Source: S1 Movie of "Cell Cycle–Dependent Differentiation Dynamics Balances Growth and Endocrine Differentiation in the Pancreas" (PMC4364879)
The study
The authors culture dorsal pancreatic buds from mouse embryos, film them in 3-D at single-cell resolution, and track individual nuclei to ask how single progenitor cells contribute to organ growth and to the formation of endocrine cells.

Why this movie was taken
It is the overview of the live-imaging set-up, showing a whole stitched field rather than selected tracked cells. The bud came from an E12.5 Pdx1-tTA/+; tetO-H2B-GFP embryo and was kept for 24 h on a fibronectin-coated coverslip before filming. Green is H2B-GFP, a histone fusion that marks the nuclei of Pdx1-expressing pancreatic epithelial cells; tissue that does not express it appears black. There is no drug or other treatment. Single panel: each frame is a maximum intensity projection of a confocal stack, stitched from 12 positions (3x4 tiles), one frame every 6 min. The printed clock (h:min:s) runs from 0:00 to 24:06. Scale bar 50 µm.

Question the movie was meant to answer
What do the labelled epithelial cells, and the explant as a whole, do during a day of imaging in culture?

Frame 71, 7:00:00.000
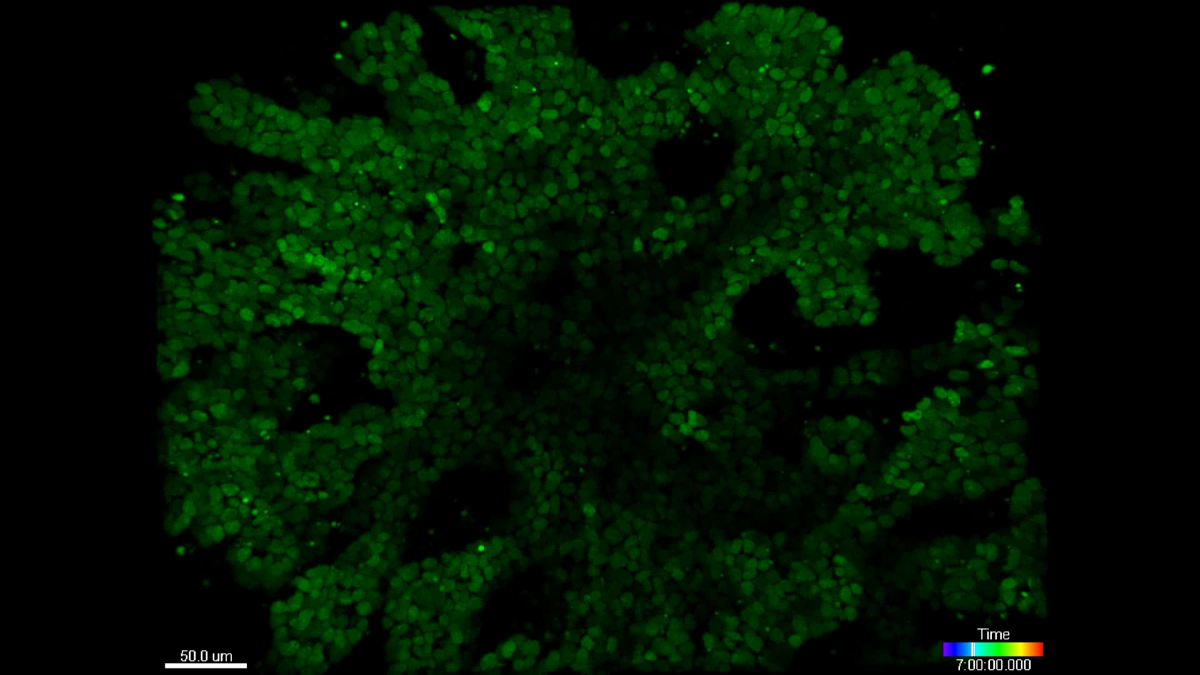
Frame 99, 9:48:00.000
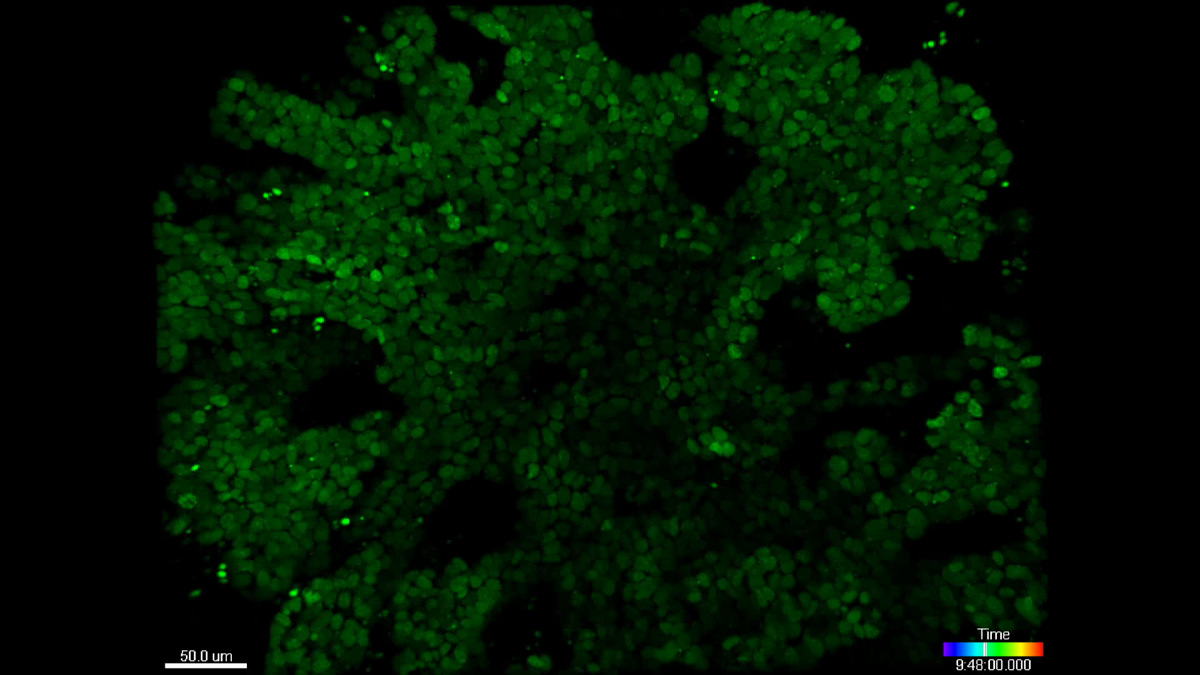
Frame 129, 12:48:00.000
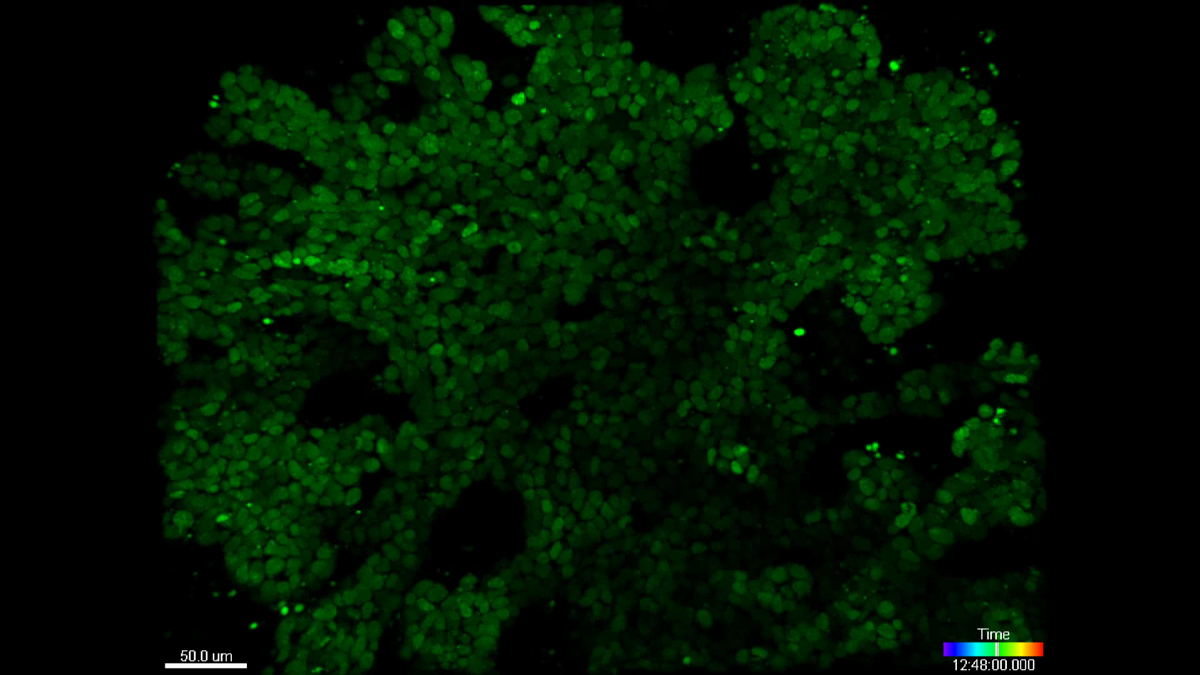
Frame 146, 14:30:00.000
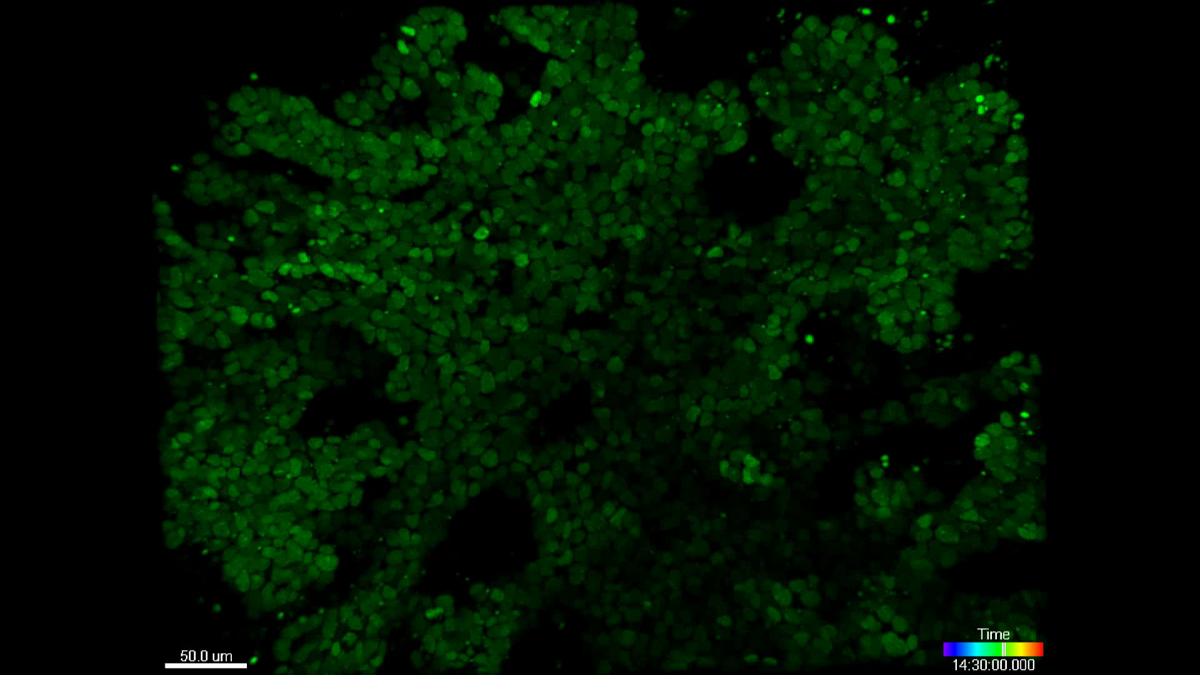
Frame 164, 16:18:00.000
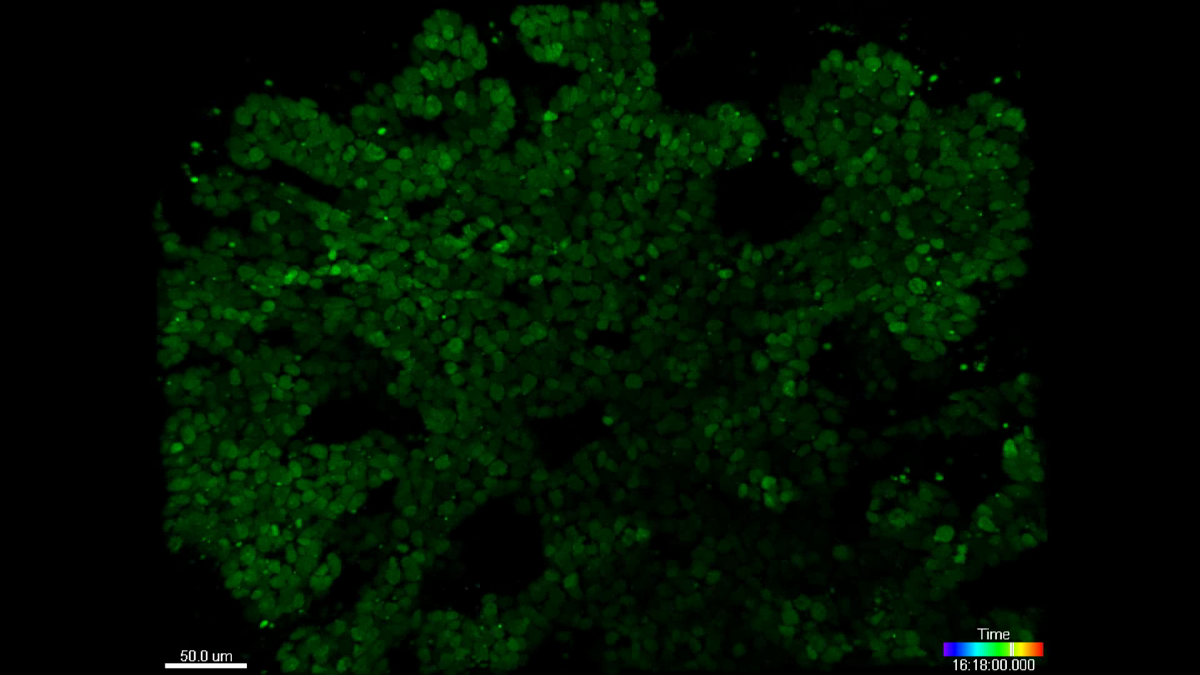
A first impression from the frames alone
An epithelial loop opens by thinning of its outer bridge, turning a hole into a cleft. Seen: the gap is surrounded by nuclei at the start, its outer bridge thins until a cleft nearly opens by 9:48, and the gap is clearly open outward by 14:30. It stays open and widens to the end, unlike the bud and notch, which reverse. Established knowledge: the pancreatic duct network matures from a looped plexus to a tree, so loops must be lost. Inference: pulling apart of the two lobes may sever a loop and so make a lasting cleft between branches, without new outgrowth. A thin unlabelled or out-of-plane connection may remain.

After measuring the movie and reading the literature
Two touching buds part; no loop shown breaking
A dark hole that seems to break open at the edge of one cultured mouse pancreas is most likely a pocket between two buds that were pressed together, since a dark line between them is already visible in the first frames, and the buds later move apart.

The decisive test, the original z-stack with membrane and lumen markers, could not be run, and the other movies cannot replace it (0 of 5 usable). This report concerns one event.

The black gap between the upper two lobes looks like a hole closed by a bridge of cells that later breaks. The opening is real. The gap first joins the outside at about 12.7-13.4 h, stays joined after about 14.5 h but for 2 frames, and ends about 23 um wide, with setbacks on the way. The first reader was also right that the junction darkens from about 7 h: the whole-route bottleneck falls from 0.98 of tissue brightness in frames 51-70 to 0.67, 0.51 and 0.28 in the next three blocks.

The starting point is what fails. Enlarged, the bridge is two round-fronted buds with a thin dark line between them, seen in frames 1-6, 33-45 and 57-63. In 10 of 10 hand-picked frames this line averages 0.14-0.34 of local tissue brightness, against 0.63-0.67 for ordinary tissue, and at most 0.1% of random strips are as dark. In a maximum projection, that means little nuclear signal at any imaged depth along most of the line. The left bud shows its own ring of nuclei.

Three measurements go against full separation. Frames 7-30, 24 frames in all, do not show the seam as a group. Every early seam crosses a point at 0.58-0.82 of tissue brightness. The whole-route test did not separate the early seam from other routes. A small adhesion or link of a few cells, lost later, therefore remains possible (about 20%). I put two buds that touch or overlap and then part at about 70%, and a true epithelial loop breaking at about 5%. What moved the buds, and what fills the gap, is untested.

The paper prints stills of this event in S1 Fig A-E without comment and describes only growth, movement, branching and acinus formation. The nearest work I opened films clefts splitting acini in the same explant type, pulled by ductal cells on the basement membrane (PMC11805742). Here two apparently separate buds part. What is left as new is one unmarked example of ordinary branching movement, which looked like a breaking loop at low magnification.

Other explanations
1. Small adhesion or link of a few cells between otherwise separate buds, lost at 12-14 h (about 20%). For: brighter points on the seam, frames 7-30, whole-route bottleneck near 1 until about 7 h and then falling to 0.28. Against: no bridging cell identified; overlapping or touching buds give the same picture.
2. A continuous epithelial bridge, part of a true duct loop, thins and breaks (about 5%). For: bottleneck declines from frame 71, and the gap stays open. Against: the seam is visible in frames 1-6 and 33-45.
3. Bleaching, display scaling, stitching or another technical cause for the opening (about 5%). Against: seam values are normalised to same-frame tissue, and opening precedes the brightness jump at frames 177-178. The late widths are more exposed to it.
Overlap at different depths is inside the favoured reading; a projection cannot separate it from contact.

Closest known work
Nearest opened: PMC11805742 (passages read): time-lapse of E12.5 mouse pancreas explants; ductal cells pull the acinar basement membrane, clefts form and split acini, and contractility keeps split acini from merging. Same: tissue, culture, lasting clefts. Differs: a new cleft within one acinus; here two apparently separate buds part. Left as new: at most one unmarked example of buds parting.
PMC2801489 (passages read): E12.5 explants remodel into branched monolayers interleaved with mesenchyme; the passages show fixed endpoints.
PMC13596649 (preprint, passages read): transient lumenal plexus, live lumen formation and fusion; no bud separation in the passages read.
PMC4401649 (abstract only): pruning of zebrafish vessel loops, another tissue.

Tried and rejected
Whole-route minimax from hole to outside, with a seam-blocked comparison: the outer seed was noisy and some frames took routes away from the seam, but its result is reported because it goes against early separation and for darkening after 7 h.
First seam/null script crashed; rerun. Some boxes included a notch in the hole's roof, so longer hand-placed boxes were used.
At threshold 14 the hole joins the outside in frames 38-40, 46, 87 and 100. This would favour an early open seam, but the route was not traced, so it is not used as proof.
Debris passing through the seam: fragments lie at the outer notch and in the hole, but none could be followed through.
I withdrew my earlier wording that the gap widens smoothly, that no nucleus crosses the seam, and that thinning is absent.
Literature searches found no closer report.

